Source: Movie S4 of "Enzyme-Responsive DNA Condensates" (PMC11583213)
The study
The authors build cell-free, membrane-less condensates from four-armed DNA nanostars. Each nanostar carries a single-stranded anchor strand to which a complementary, fluorophore-labelled RNA or DNA substrate can hybridise. They use microscopy to study how substrates and enzymes behave in these condensates.

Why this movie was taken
It is one of a set using RNA substrates of different lengths (14, 25 and 40 nt). Here the 25 nt RNA is used; no enzyme is mentioned for this movie. Yellow is the labelled RNA (Atto 647 in the paper's three-strand experiments; probably the same here). Left panel: bright-field; middle: epifluorescence; right: overlay of the two. The round object is a DNA condensate. Buffer with 10 mM MgCl2, pH 8.0, 30 °C; RNA and nanostars probably 200 nM each, as stated for the 40 nt strand. Printed clock 0 to 120 min, 121 frames, so about 1 min per frame. Scale bar 10 µm.

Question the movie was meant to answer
How does the distribution of the RNA signal inside and outside the condensate change over time, if at all?

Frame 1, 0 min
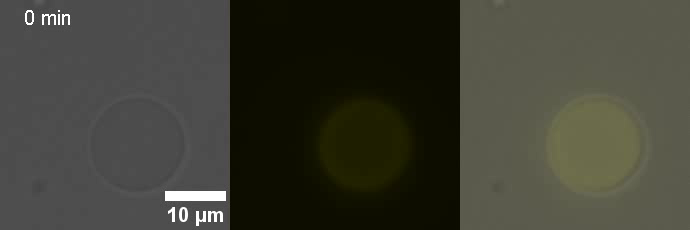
The condensate is a membrane-less droplet built from four-armed DNA nanostars. In nanostar systems generally, short sticky ends on the arms pair weakly and condense the particles into a gel or a liquid (PMC10275875), with Mg2+ screening the backbone charge. Surface tension rounds such a network while its bonds can rearrange, consistent with the smooth circular outline here, about 15 µm across, though shape alone does not show how fluid it is at 30 °C. Each nanostar also carries a single-stranded anchor, so the 25 nt RNA can be captured by base pairing. With no lipid barrier, RNA entry should depend on diffusion through the DNA mesh and on how often a strand meets a free anchor and binds. The experiment asks whether the RNA distribution changes over two hours; with no enzyme mentioned, changes would most simply reflect binding, exchange or diffusion, or dye bleaching.

At clock zero the condensate already holds more labelled RNA than the surrounding buffer: its weak signal fills the whole disc and drops at the bright-field boundary. Hybridisation to anchors is the likely cause, though this frame cannot separate bound from free RNA. The signal is nearly flat, slightly stronger near the edge. Because epifluorescence sums through depth, a uniformly filled sphere should look brightest at its centre, so RNA is probably enriched toward the surface, but a flattened droplet or compression could contribute.

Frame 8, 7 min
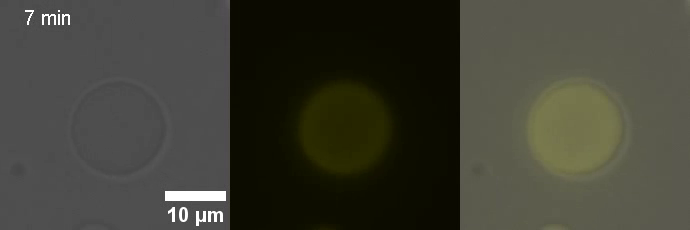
The condensate is taking up RNA: its signal rises gradually over seven minutes while the surrounding buffer begins to dim slightly, so the contrast between inside and outside grows. The simplest reading is that RNA strands are arriving from solution and pairing with free anchors, faster than they leave. A steady rise also argues against bleaching as the dominant effect so far, although a small focus change could add to it. At about 6 min an out-of-focus, weakly labelled body, probably another condensate, drifts past, a reminder that other droplets may share the same RNA supply.

A free 25 nt strand should diffuse several micrometres in buffer within about a second, so uptake over minutes suggests a slower step. Probably strands are caught by anchors as they work inward, or the dense droplet must collect RNA from a large volume of dilute solution.

The outer zone is now about a tenth brighter than the centre, which supports RNA entering from the surface. The droplet stays round and about 15 µm wide, so uptake has not visibly swollen or disrupted the DNA network.

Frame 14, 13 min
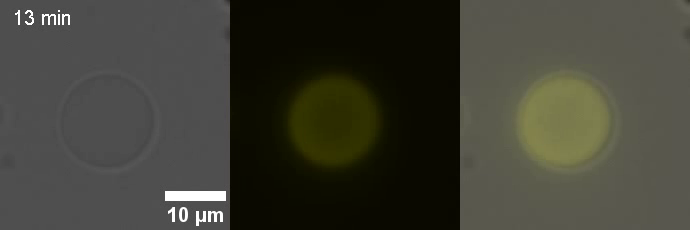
The condensate keeps collecting RNA, and the strands accumulate faster in its outer zone than in its core. Signal climbs in small steps across the whole droplet over these six minutes, while the buffer outside dims, which fits the droplets drawing free RNA out of solution. The shallow dip at the centre now recurs in successive frames inside a broad brighter outer zone. Because a uniformly loaded sphere should look brightest at its centre, this strengthens the case for surface enrichment; simple flattening would give an even disc, not a dip.

Probably, free anchors near the surface capture incoming strands first. If a long RNA-DNA duplex holds each strand tightly, RNA could move deeper only by rare release, strand exchange between anchors, slow movement of loaded nanostars, or new strands passing anchors that are already filled. The core still brightens, but light from the loaded shell above and below could account for much of that.

The droplet drifts slightly yet keeps its width and round outline, so the network tolerates the loading.

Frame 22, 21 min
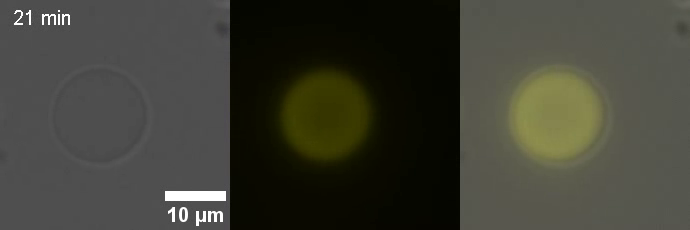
The condensate is still taking up RNA: over these eight minutes its signal climbs by small steps in both the outer zone and the core. The buffer has meanwhile dimmed steadily since the first minutes and is now close to the detection floor. It falls as the droplet brightens, so the droplets are probably draining free RNA from solution; bleaching of free dye is less likely, since the droplet gains signal under the same light. RNA and nanostars are probably at similar concentrations, so the anchors could bind much of the RNA supply.

The shallow central dip persists, and the brightest ring has crept inward, from about 5.7 µm from the centre at 7 min to about 5.1 µm now. Core and rim brighten by similar amounts, but a thickening loaded shell above and below an almost unloaded core would produce the same view. Probably RNA is filling the droplet from the outside in, as surface anchors become occupied; epifluorescence cannot show how sharp that boundary is. Bound RNA does not measurably swell the droplet, which stays round and about 15 µm wide, so the sticky-end network still holds.

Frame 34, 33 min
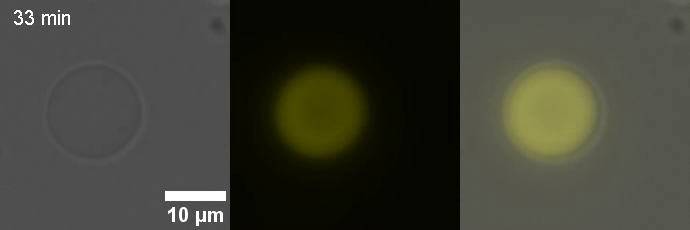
The condensate is still gaining RNA after half an hour, but more slowly: since about 22 min the total signal has risen at roughly a third of its earlier rate. The slowdown begins as the surrounding buffer nears its detection floor, so a dwindling supply of free RNA probably contributes, along with the longer path to anchors that remain free. Signal still climbs without a jump or plateau, so capture continues to outpace release and bleaching.

The central dip persists, while the brightest ring moves inward from about 5.1 to 4.1 µm from the centre and the outermost zone gains less than before. This fits outer anchors nearing full occupancy while a still mostly unloaded core shrinks. A strand diffusing freely through an open mesh should even out across a 7 µm radius within seconds to a minute, so a lasting dip fits RNA held back by hybridisation. Strands that find the outer anchors occupied can travel deeper; exchange between anchors or rearrangement of loaded nanostars could also carry RNA inward.

The droplet keeps its roughly 15 µm width and round outline, so the added RNA has not visibly weakened the network.

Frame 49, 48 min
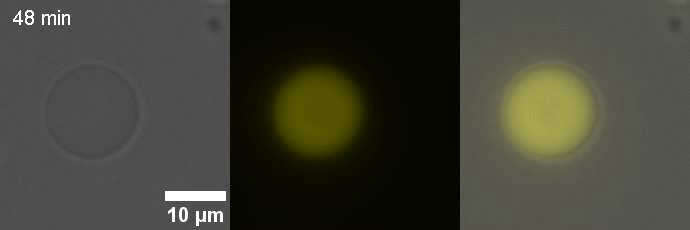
The core of the condensate is now catching up with its outer zone while the droplet as a whole keeps gaining RNA. Signal climbs gradually across the disc over these fifteen minutes, more in the centre than at the rim, and the central dip, broad at 33 min, narrows and fades until it is barely visible at 48 min. The brightest ring has closed in to about 3 µm from the centre. The loaded zone is therefore probably thickening inward: outer anchors are nearly filled, and new strands pass them to reach free anchors deeper in. The total still rises steadily, so fresh RNA must be arriving, not only strands moving in from the rim, although the buffer is too dim to show the supply.

Treated as simple diffusion, evening out a 7 µm radius over most of an hour implies an effective mobility of only about 0.001–0.01 µm²/s, ten thousand or more times below that of a free 25 nt strand. The low value fits capture by anchors along the way, with rare release or exchange as possible additions. A flat projection does not prove uniform loading: a uniformly filled sphere should peak at its centre, so the innermost core is probably still underfilled.

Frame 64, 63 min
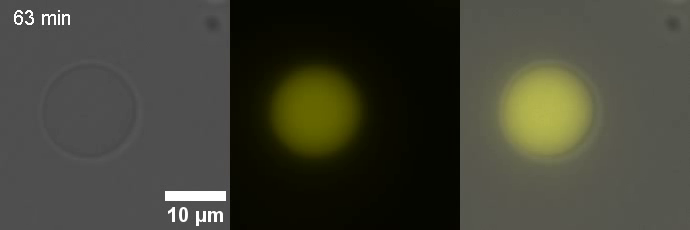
The core of the condensate has caught up with its outer zone, and the droplet is still gaining RNA. The faint central dip weakens through the low fifties and is lost by about 59 min. By 63 min the signal peaks gently at the centre and falls toward the edge, close to the profile expected from an evenly loaded sphere. Over these fifteen minutes the centre gains several times more than the rim. The rim does not dim as the core fills, and the total keeps rising, so new strands passing already occupied outer anchors probably supply much of the core; inward movement of bound RNA could add to it. A slight focus shift could contribute, but the bright-field outline stays similar.

This reversal weakens persistent core quenching or a core closed to RNA as explanations for the earlier dip. Anchors in the core probably fill late because those nearer the surface catch strands first. The droplet's width is unchanged, and total uptake shows no clear plateau.

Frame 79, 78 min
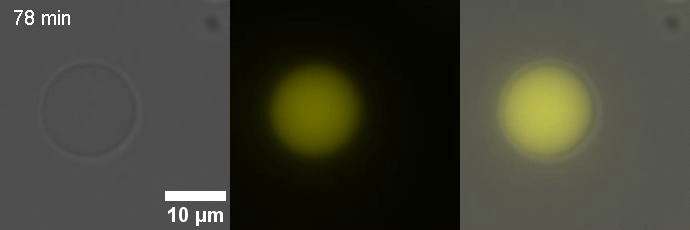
The condensate finishes loading its core, and its total uptake slows sharply. The centre keeps brightening until about 66 min, then its rise drops to less than a tenth of the earlier rate, while the outer zone gains only a little throughout. The central peak is a little clearer than at 63 min, and the earlier dip does not return. This supports RNA having spread through the whole network rather than staying in a surface shell.

Uptake slows within minutes of the core filling. That timing favours accessible anchors running out, since the last free ones would lie at the centre. Few remaining free strands could add to it; at the probable equal concentrations, both could happen together. Bleaching that offsets some continuing uptake would look similar, so this is not proof of equilibrium. The buffer stays near the detection floor, so captured RNA shows no sign of leaking out. The droplet keeps its width and round outline, so even the loaded core has not visibly swollen or loosened the network.

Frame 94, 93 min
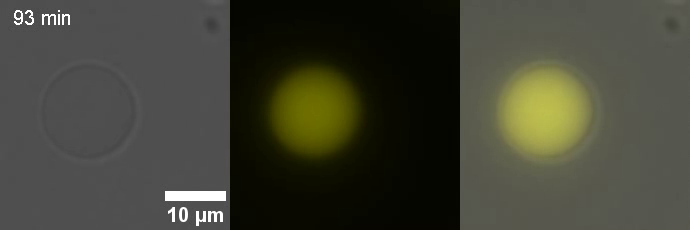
The condensate has reached a near-plateau but not a complete stop: from 78 to 93 min its RNA signal creeps up by only about 1–2%, in core and outer zone alike. Net uptake is therefore very small, perhaps a few late strands finding the last free anchors, although a slight drift in imaging brightness could produce a change this small. The gentle central peak holds its shape, as expected once RNA has spread through the droplet and no strong inward gradient remains.

A nearly steady signal need not mean that every strand is still. Strands may still swap between anchors, or travel with rearranging nanostars, without altering the total or the profile. The buffer shows no visible rise, so the droplet retains its RNA, probably because a 25 nt strand pairs stably with its anchor at 30 °C in Mg2+. Whether loading slowed because free RNA ran out or anchors filled remains unresolved. The unchanged round outline and roughly 15 µm width show no sign that the loaded network is swelling or dissolving.

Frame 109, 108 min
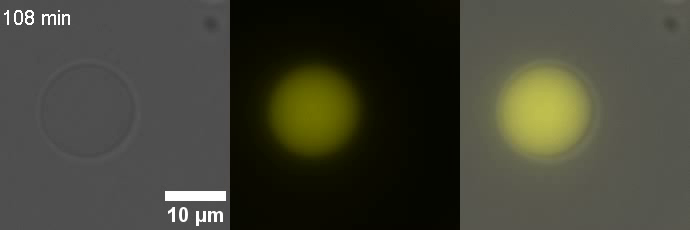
The condensate is holding its RNA load close to a plateau: from 93 to 108 min the signal edges up by only about another 1%, and neither the gentle central peak nor the dark surroundings change visibly. With the previous interval, that makes half an hour of slight gain and no loss. Bleaching is therefore not outpacing uptake, though it could hide part of it. Strands may still exchange between anchors unseen.

The plateau also suggests that the RNA stays largely intact. If contaminating nuclease were cutting it, short labelled fragments would probably pair weakly, escape and dim the droplet, although a dye left on a still-bound piece would hide some cutting. The study's companion enzyme movie, probably of the same RNA, shows what such loss looks like: a loaded droplet goes dark within a few minutes while its outline remains. The round outline and width are unchanged here, so the loaded nanostar network remains stable.

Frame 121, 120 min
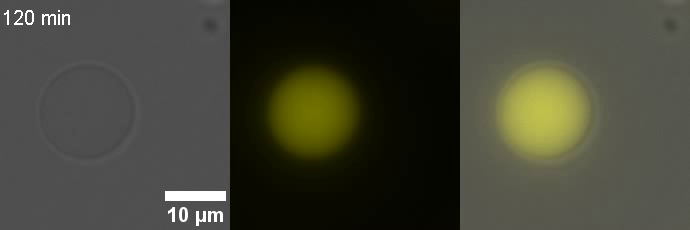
The condensate ends the two hours still holding its RNA near the plateau: from 108 to 120 min its signal creeps up by about 1%, with the gentle central peak unchanged. Since 78 min the total gain is only about 4%, small against the earlier loading, so the droplet is probably close to balance, with accessible anchors filled, free RNA nearly used up, or both. An imaging drift could account for some of so small a rise.

Over the whole movie, the 25 nt RNA first loaded the outer zone, filled the core from outside in by a little over an hour, and then stayed put. That sequence fits anchors capturing strands in turn, those nearest the surface first, although release, exchange and unseen nanostar rearrangement could have carried part of it. Because the buffer sits near the detection floor, a small free pool or slow exchange with it cannot be excluded.

The droplet keeps its round outline and roughly 15 µm width, so full loading has not visibly disturbed the sticky-end network.

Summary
The condensate is a membrane-less droplet of DNA nanostars, held together, as in nanostar systems generally, by weak, reversible sticky-end pairing (PMC10275875). Its single-stranded anchors can capture the 25 nt RNA by base pairing. At 0 min it already held more RNA than the buffer, so partitioning had begun before imaging. It gained RNA fast until about 22 min while the buffer dimmed, then at roughly a third of that rate to about 63 min. A shallow central dip showed RNA concentrated in the outer zone; the brightest ring moved from about 5.7 µm from the centre at 7 min to 4.1 µm at 33 min and 3 µm at 48 min, and closed by about 59 min. The core stopped filling near 66 min, and total uptake slowed sharply with it. From 78 to 120 min the signal rose by only about 4%. Strands probably filled anchors from the surface inward, later ones passing occupied anchors; release, exchange or movement of loaded nanostars may have helped. The droplet stayed round and about 15 µm wide, so loading did not visibly disrupt the network.

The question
RNA accumulates inside the condensate, first in the outer zone, then inward to the core, and stays there. The movie answers the inside part fairly clearly: 0 and 21 min show uptake, 21 to 48 min the closing ring, 63 min the central peak, and 93 and 120 min the near-plateau. The exact internal profile is less certain, because epifluorescence sums through depth and the dip was shallow. Outside, the buffer dims steadily over about the first 24 min, fitting depletion of free RNA, and then lies at the detection floor, so its later course is unknown. Binding is inferred, since bound and free RNA look alike, and this is one droplet.

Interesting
First, RNA took about an hour to reach the centre of a 7 µm radius, far slower than free diffusion. Outside-in filling of anchors could explain this, with moderate confidence; slow supply from solution also contributes, probably. The companion movies show the same inward closing, by about 21 min for the 14 nt RNA and about 50 min for the 40 nt RNA in a larger droplet, so strand length alone does not set the pace. In another DNA condensate, strands binding internal barcodes advance as a sharp front at constant speed (PMC12373509). Confocal imaging with anchor-free nanostars, in droplets of matched size, would show whether a front exists here.

Second, uptake nearly stopped within minutes of the core filling, while RNA stayed inside. This favours filled anchors over exhausted RNA, with low to moderate confidence. Adding RNA with a second dye at 90 min would distinguish them: further uptake without loss of the first dye means free anchors remained, whereas replacement means exchange.

Third, loading caused no visible swelling, although duplex formation adds charge and stiffens anchors. In the barcode condensate, by contrast, strand binding swelled the material about fourfold in volume (PMC12373509). The sticky ends may dominate the mechanics here; confidence is low, because shape says little about viscosity or density. Droplet fusion times or bead tracking with and without RNA would reveal hidden softening.

